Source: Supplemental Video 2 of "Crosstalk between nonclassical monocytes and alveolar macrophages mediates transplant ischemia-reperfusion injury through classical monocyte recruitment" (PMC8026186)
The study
The authors transplant left lungs between mice and test how donor immune cells, including nonclassical monocytes kept in the graft's vessels, affect the behaviour of the recipient's classical monocytes after reperfusion.

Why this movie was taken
It is one of a pair (Videos 1 and 2) comparing wild-type donor lungs with Nr4a1-/- donor lungs, which lack nonclassical monocytes. By file order this is probably the Nr4a1-/- graft, but the caption does not say, so it could be the wild-type one. Intravital two-photon imaging of the transplanted lung in a living, anaesthetised, ventilated mouse (syngeneic B6), between 2 and 2.5 h after reperfusion. Green: CCR2-GFP cells (classical monocytes, taken to come from the recipient). Red: blood vessels, filled with injected 655 nm Qdots. Single 3D view; planes about 220 x 240 µm. The printed clock runs from 0 to about 27 min over 80 frames (about 20 s apart). Scale bar 20 µm.

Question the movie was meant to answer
How many CCR2-GFP cells are in the graft, does this change over time, and where are they relative to the vessels?

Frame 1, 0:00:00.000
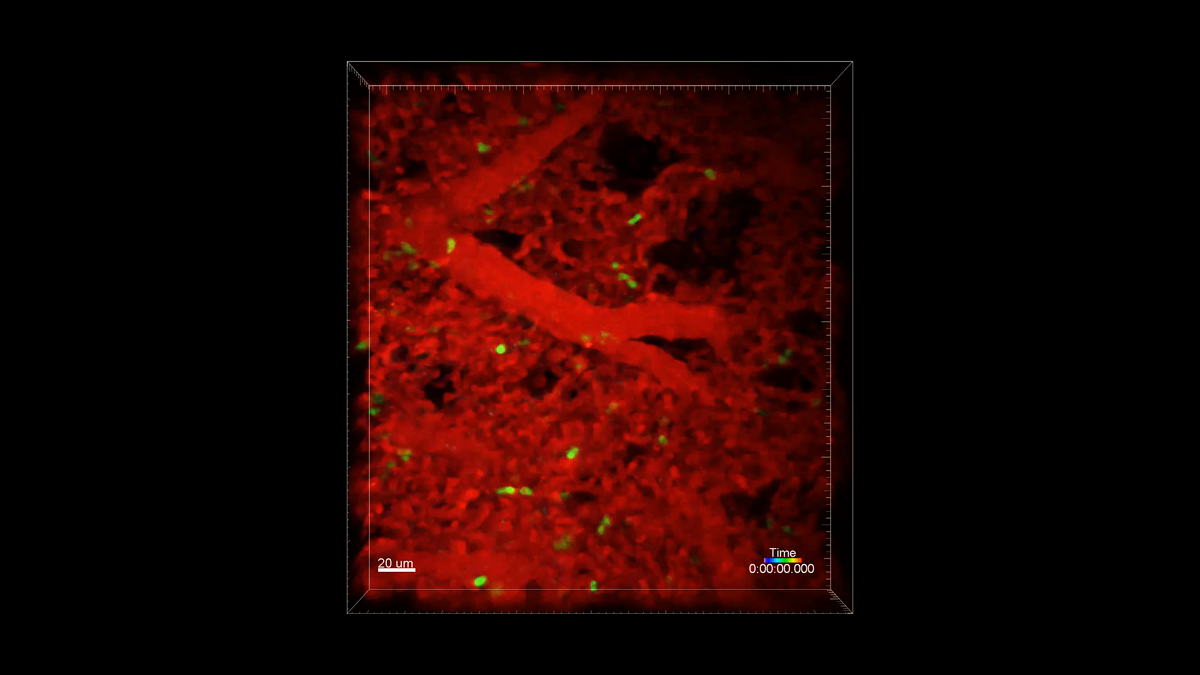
The graft is a living, ventilated lung about two hours into reperfusion, and its microcirculation is open. Qdot-labelled plasma fills a branching vessel, either a small artery or a vein, and the dense capillary mesh that wraps the alveoli. The unlabelled gaps are probably mostly alveolar airspaces, and they show no obvious plasma flooding.

Blood normally crosses this mesh through segments about as narrow as a leukocyte, so monocytes must deform to pass and readily pause there. In reperfusion injury, CCR2 ligands bring classical monocytes into the lung (CCL7 more than CCL2 after hilar clamping, PMC10940088), where they help neutrophils leave the vessels. Donor nonclassical monocytes, retained in the graft's vessels, are known to drive neutrophil recruitment (PMC10940088); whether they also change classical monocyte behaviour is the question here. This graft probably lacks them, but that is unconfirmed.

Already about 30 CCR2-GFP cells, some dim and probably deeper, are scattered singly or in small groups. Most lie within the capillary-rich tissue, with only a few over or beside the large vessel, including dim ones near its fork. Some are round and others elongated, as expected of cells squeezed into capillaries, though crawling cells could look similar. One projected frame cannot separate cells inside vessels from those just outside, or arrested cells from passing ones.

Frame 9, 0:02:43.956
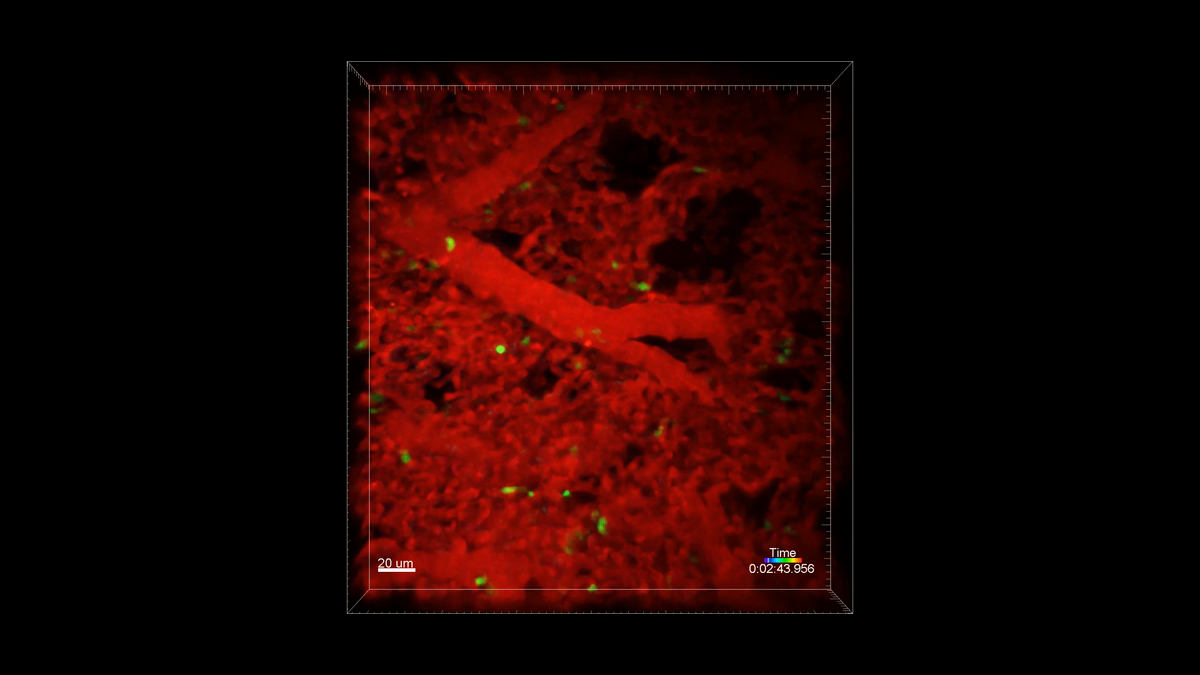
The classical monocytes are exchanging with the bloodstream, and departures outnumber arrivals: bright CCR2-GFP cells fall by roughly a fifth to a quarter while plasma brightness hardly changes. The round cell below the large vessel and the one at its branch point barely move for almost three minutes, so they are retained, by adhesion or by physical trapping. Another cell leaves its capillary-rich site within about 20 s, and one in the lower capillary bed appears, stays for at least 20 s and is gone within about 40 s more, as expected of cells that lodge briefly and are then carried on by flow.

Even over the large vessel, some cells linger. Two dim ones near its fork creep about 4 µm along it, as if crawling on the wall. A faint signal held near the lower margin since the start brightens at about 2:23 and is gone 20 s later, and another over the upper limb lasts only about 40 s, so both seem to have adhered briefly. The cell on the curved vessel beside the airspaces lengthens and shifts about 6 µm along it, also slow enough for crawling. Another fades over minutes while its neighbours stay bright, perhaps moving deeper; extravasation cannot be shown here. Plasma filling and airspaces look unchanged.

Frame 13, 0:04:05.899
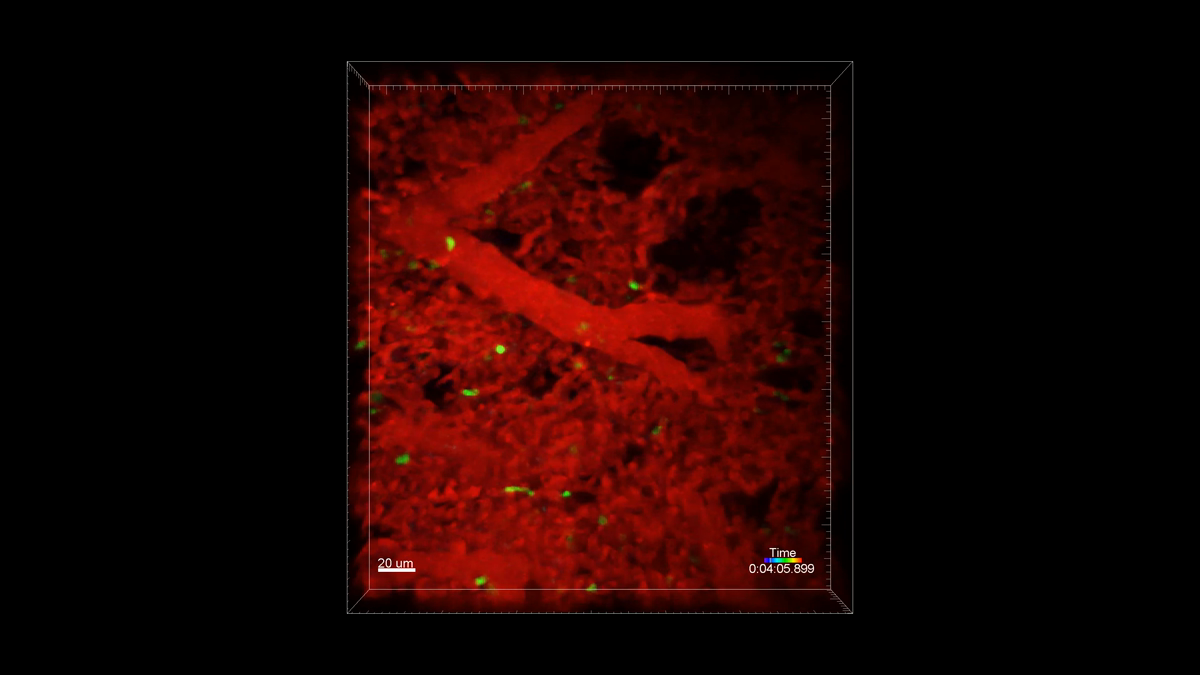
Classical monocytes continue to turn over within a mostly stable retained population, with no net accumulation. A CCR2-GFP cell lodges in the capillary tissue beside a small airspace, arriving within one 20 s interval. It is stretched to about 10 µm at first, then shortens to about 8 µm and holds for at least 40 s. Rapid arrival followed by arrest suggests delivery by flow, then trapping or adhesion in a narrow segment. Conversely, a bright cell in the lower capillary bed vanishes within 20 s, leaving a dim signal, and another, near the large airspaces, leaves after holding its place since the movie began. One beside the large vessel's upper limb shows only once, consistent with passage.

The branch-point cell and the round cell below the vessel remain fixed, so retention now exceeds four minutes. One dim cell over the large vessel crawls on at about 3–4 µm/min, passing the other there. The cell just above the large vessel moves about 5 µm and changes shape, possibly crawling. The earlier cell on the curved vessel fades from view, but that vessel dims too, so tissue shifting out of the imaged depth could explain its loss.

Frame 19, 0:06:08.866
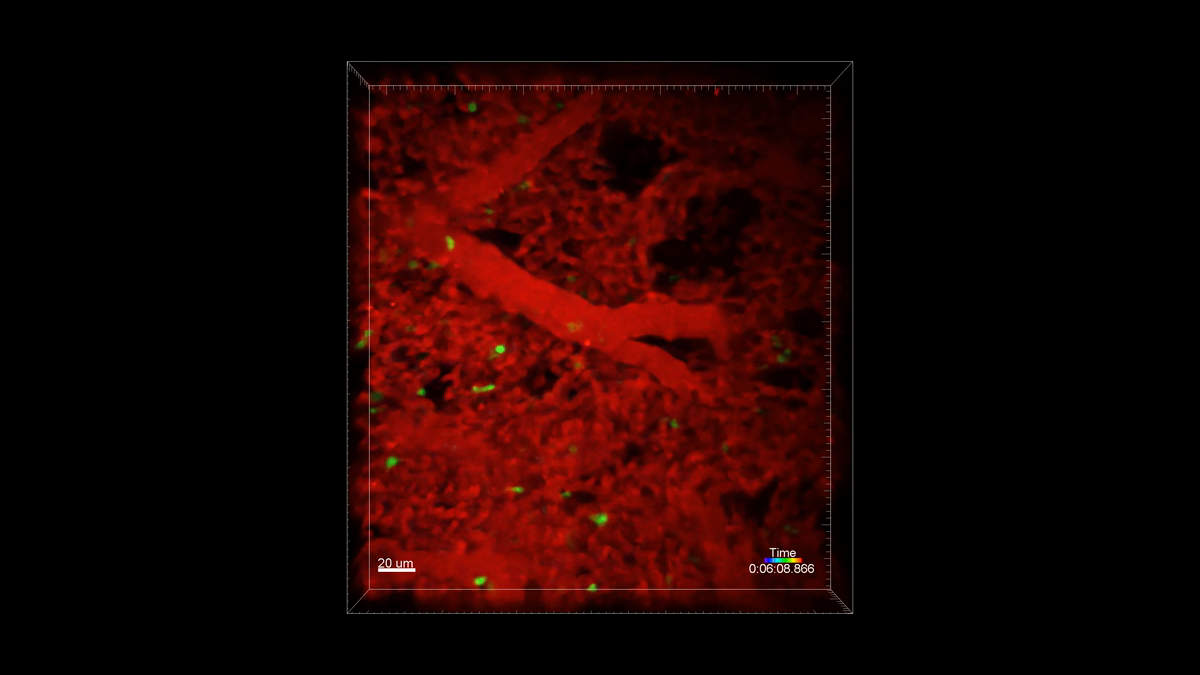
Several retained classical monocytes are now creeping through the capillary bed, while flow still delivers and removes others, so the CCR2-GFP count stays about level. The cell that lodged beside the small airspace extends toward one side, rounds up ahead, then stretches to about 12 µm, advancing some 8 µm in two minutes. This stretch-and-shorten cycle fits amoeboid crawling, so passive trapping, raised earlier, no longer explains it well. A cell farther left creeps about 6 µm the opposite way while the round and branch-point cells stay fixed, now beyond six minutes, which argues against tissue drift. The crawling is probably intravascular, but the projection cannot prove it.

In the lower bed, a bright cell arrives within 20 s and holds for over 80 s, inching about 4 µm, whereas another nearby appears only once, as if passing through. The cell above the large vessel moves toward the large airspace and dims, perhaps going deeper.

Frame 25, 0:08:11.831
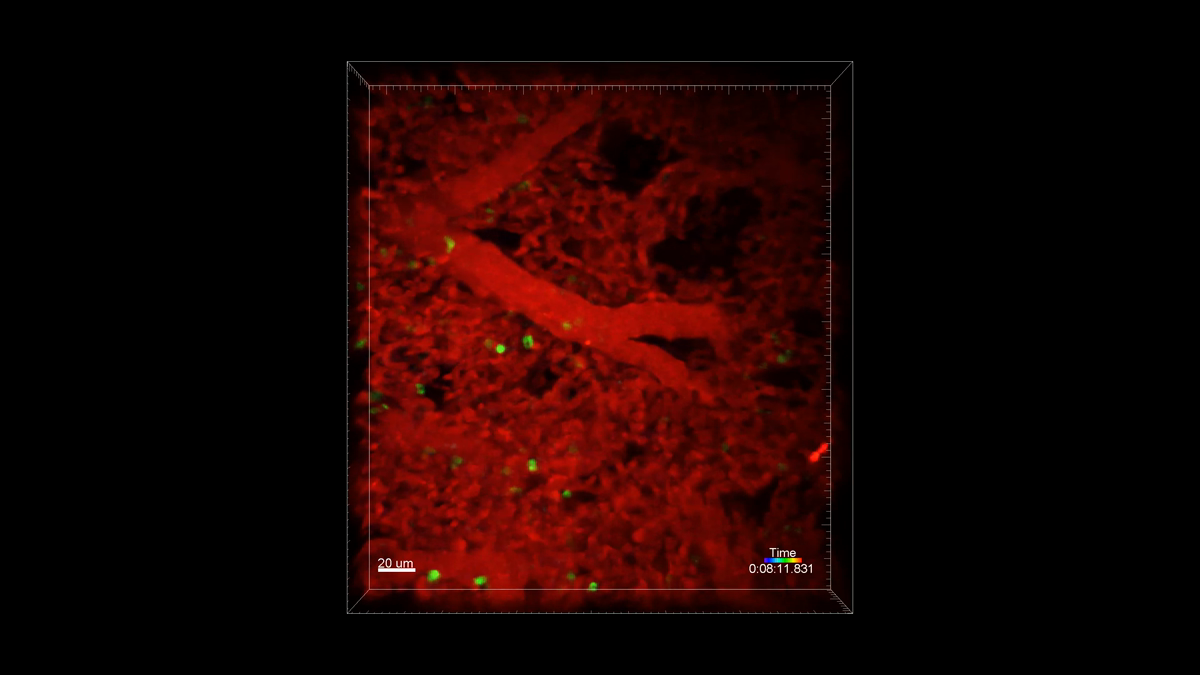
Retention of classical monocytes in this graft is proving reversible, even for cells that had been crawling. The CCR2-GFP cell that crept beside the small airspace is gone within 20 s, far faster than its crawl. It was therefore probably inside a capillary and returned to flow, which strengthens the intravascular reading. Another in the lower bed also leaves within 20 s, after holding for nearly three minutes.

Arrivals balance these losses, and the count stays level. One cell lodges beside the fixed round cell and remains for at least 100 s. Its centre is dim; soluble GFP usually fills the nucleus too, so this may be a vacuole, or the cell may be folded around a structure it grips. Another holds for about a minute near the lower edge. Between them, a round cell, then an 11 µm rod, then a compact cell appear at successive sites up to 24 µm apart, perhaps one monocyte squeezing and hopping downstream, though separate cells are possible.

The round and branch-point cells have now stayed over eight minutes. The bright object newly visible at the right margin, without GFP, may be a Qdot aggregate or Qdot-laden cell.

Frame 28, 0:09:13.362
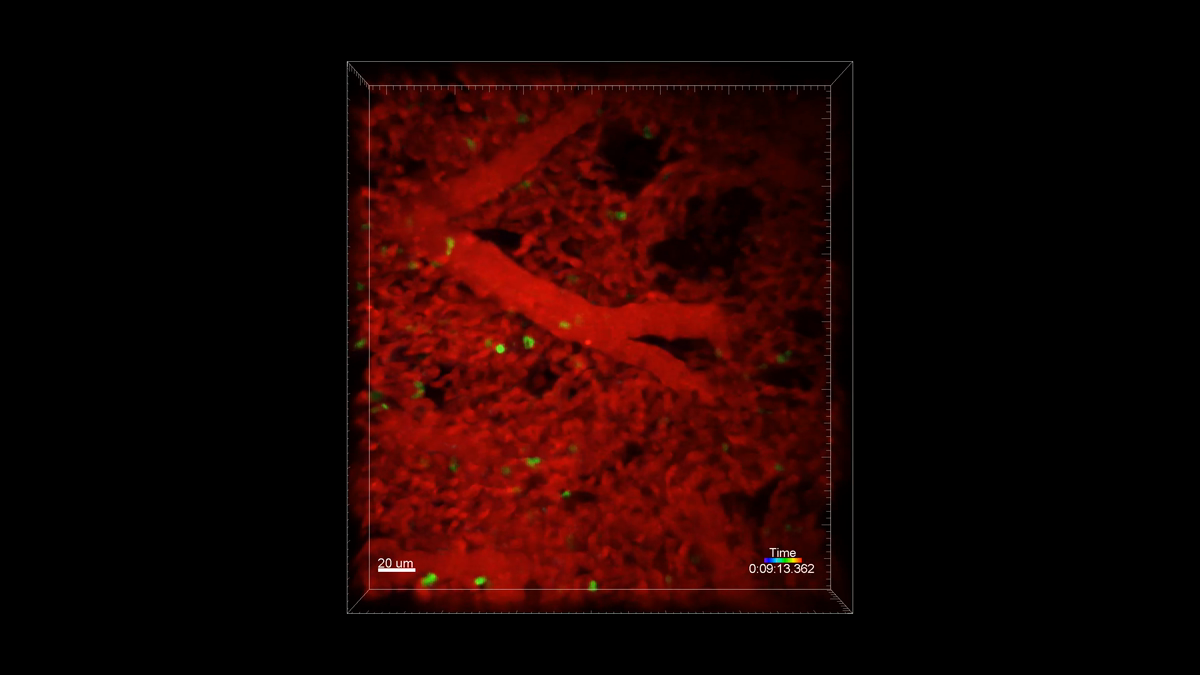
Classical monocytes keep turning over on top of a retained group, and delivery now reaches the capillary bed around the airspaces more visibly. Two CCR2-GFP cells appear there within the last 20 s, one at an airspace margin and one in the mesh between it and the large vessel. Such speed suggests delivery by flow, though whether they will stay is unknown. Beside the small left-hand airspace, another cell is seen only once, then is gone within 20 s while its neighbour lengthens toward that spot. With a few dim losses, the total stays roughly level.

Retained cells are not inert. One in the lower bed turns from upright to crosswise, shifting only about 2 µm, and another near the lower edge elongates and moves about 3 µm, consistent with active probing or squeezing between segments. The round and branch-point cells hold beyond nine minutes.

The Qdot-bright object at the margin disappeared within 20 s, so it was probably carried by flow rather than fixed in tissue.

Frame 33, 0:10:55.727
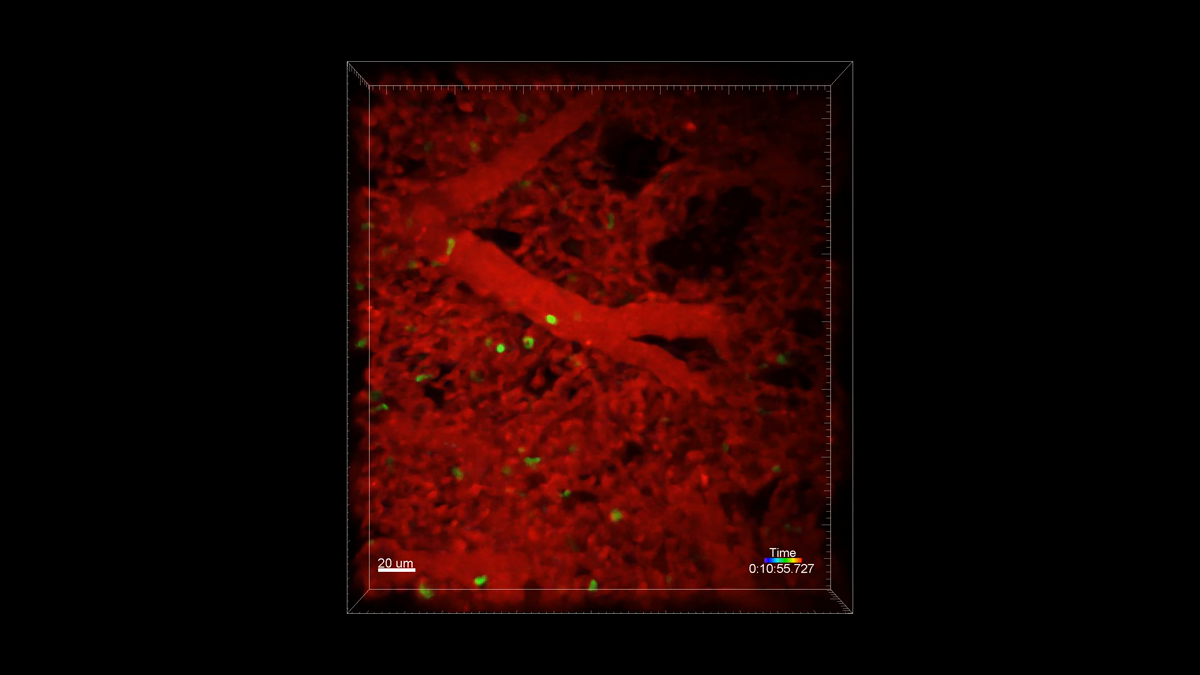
A classical monocyte that has been crawling along the large vessel since the movie began now becomes bright and stops, while the overall CCR2-GFP count stays roughly level. Its dim signal had crept about 20 µm from the fork in eight minutes. Within 20 s it vanishes as a bright, round cell appears about 7 µm further along the same path, which then barely moves for 80 s. This is probably the same cell coming round from the deep side of the vessel, though a fresh arrival is possible. The earlier pace, about 3–4 µm/min at its fastest, fits adhesive crawling and is slower than the 10 µm/min reported for nonclassical monocytes patrolling lung vessels (PMC5742122). A capillary or perivascular site above or below the vessel cannot be excluded. A second dim cell stays over the vessel near the fork.

The recent arrival between the airspace and the large vessel stayed, lengthening and shifting about 6 µm, consistent with crawling; the one at the airspace margin has gone. Beside the small left-hand airspace, a cell re-extends crosswise about 6 µm away within 20 s. In the lower bed, brief appearances at successive sites suggest hopping, or separate cells passing. The round and branch-point cells hold for nearly eleven minutes.

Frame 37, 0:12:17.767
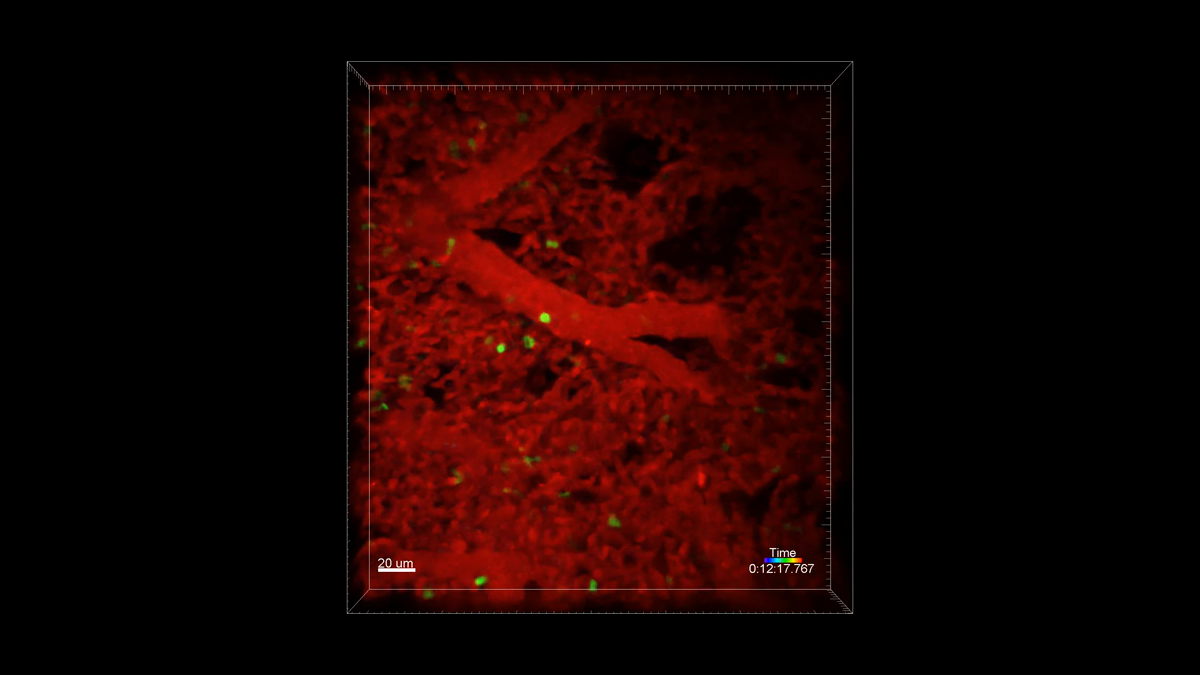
The bright classical monocyte over the large vessel creeps again, so adhesive retention fits better than a passive stop. This CCR2-GFP cell sat nearly still after brightening, then moved about 3 µm over the last 40 s, reaching the vessel's margin. Such slow displacement fits crawling on the vessel wall, though a capillary or perivascular site beside the vessel remains possible. The dimmer cell near the fork stays in place.

In the capillary bed above this vessel, a new cell lodges within 20 s, stays at least 60 s and slowly stretches crosswise, as if probing or being squeezed. The earlier crawler nearby disappears as it arrives, about 35 µm away, so it may have re-entered flow and lodged again, or these may be two cells. Beside the small left-hand airspace, an elongated cell gives way to a dimmer, rounder one about 8 µm away, perhaps the same cell, deeper.

The count stays roughly level. The round and branch-point cells hold beyond twelve minutes, and the cell beside the round one for over five.

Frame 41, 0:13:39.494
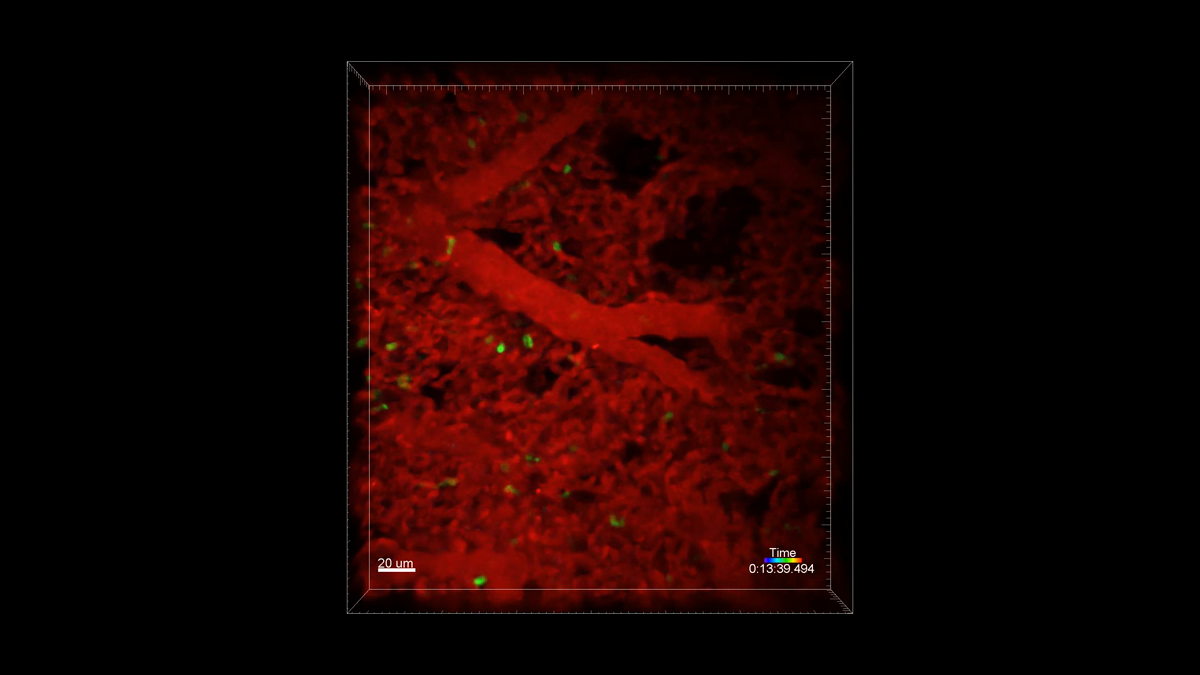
The classical monocyte at the margin of the large vessel has let go, so even this adhesion was reversible. After about three minutes as a bright cell, and probably over twelve on the vessel in all, the CCR2-GFP cell is still bright at 12:38 but gone within the next 20 s, with no dim remnant. Such an abrupt exit fits detachment from the endothelium into flow and weakens the perivascular alternative. The dim cell near the fork does not follow it, so release is individual.

Replacement continues: a cell lodges near the vessel's upper limb within 20 s and holds for at least 60 s, and another has just appeared in the left-hand capillary bed. Two cells near the lower edge leave, keeping the count roughly level, perhaps slightly lower.

A lower-bed cell turns from upright to crosswise and creeps about 6 µm, consistent with crawling, probably inside capillaries. The stretched cell above the large vessel shortens and shifts 2–3 µm. The round and branch-point cells hold beyond thirteen minutes, and the round cell's neighbour lengthens in place. Prolonged retention and rapid exchange therefore still coexist.

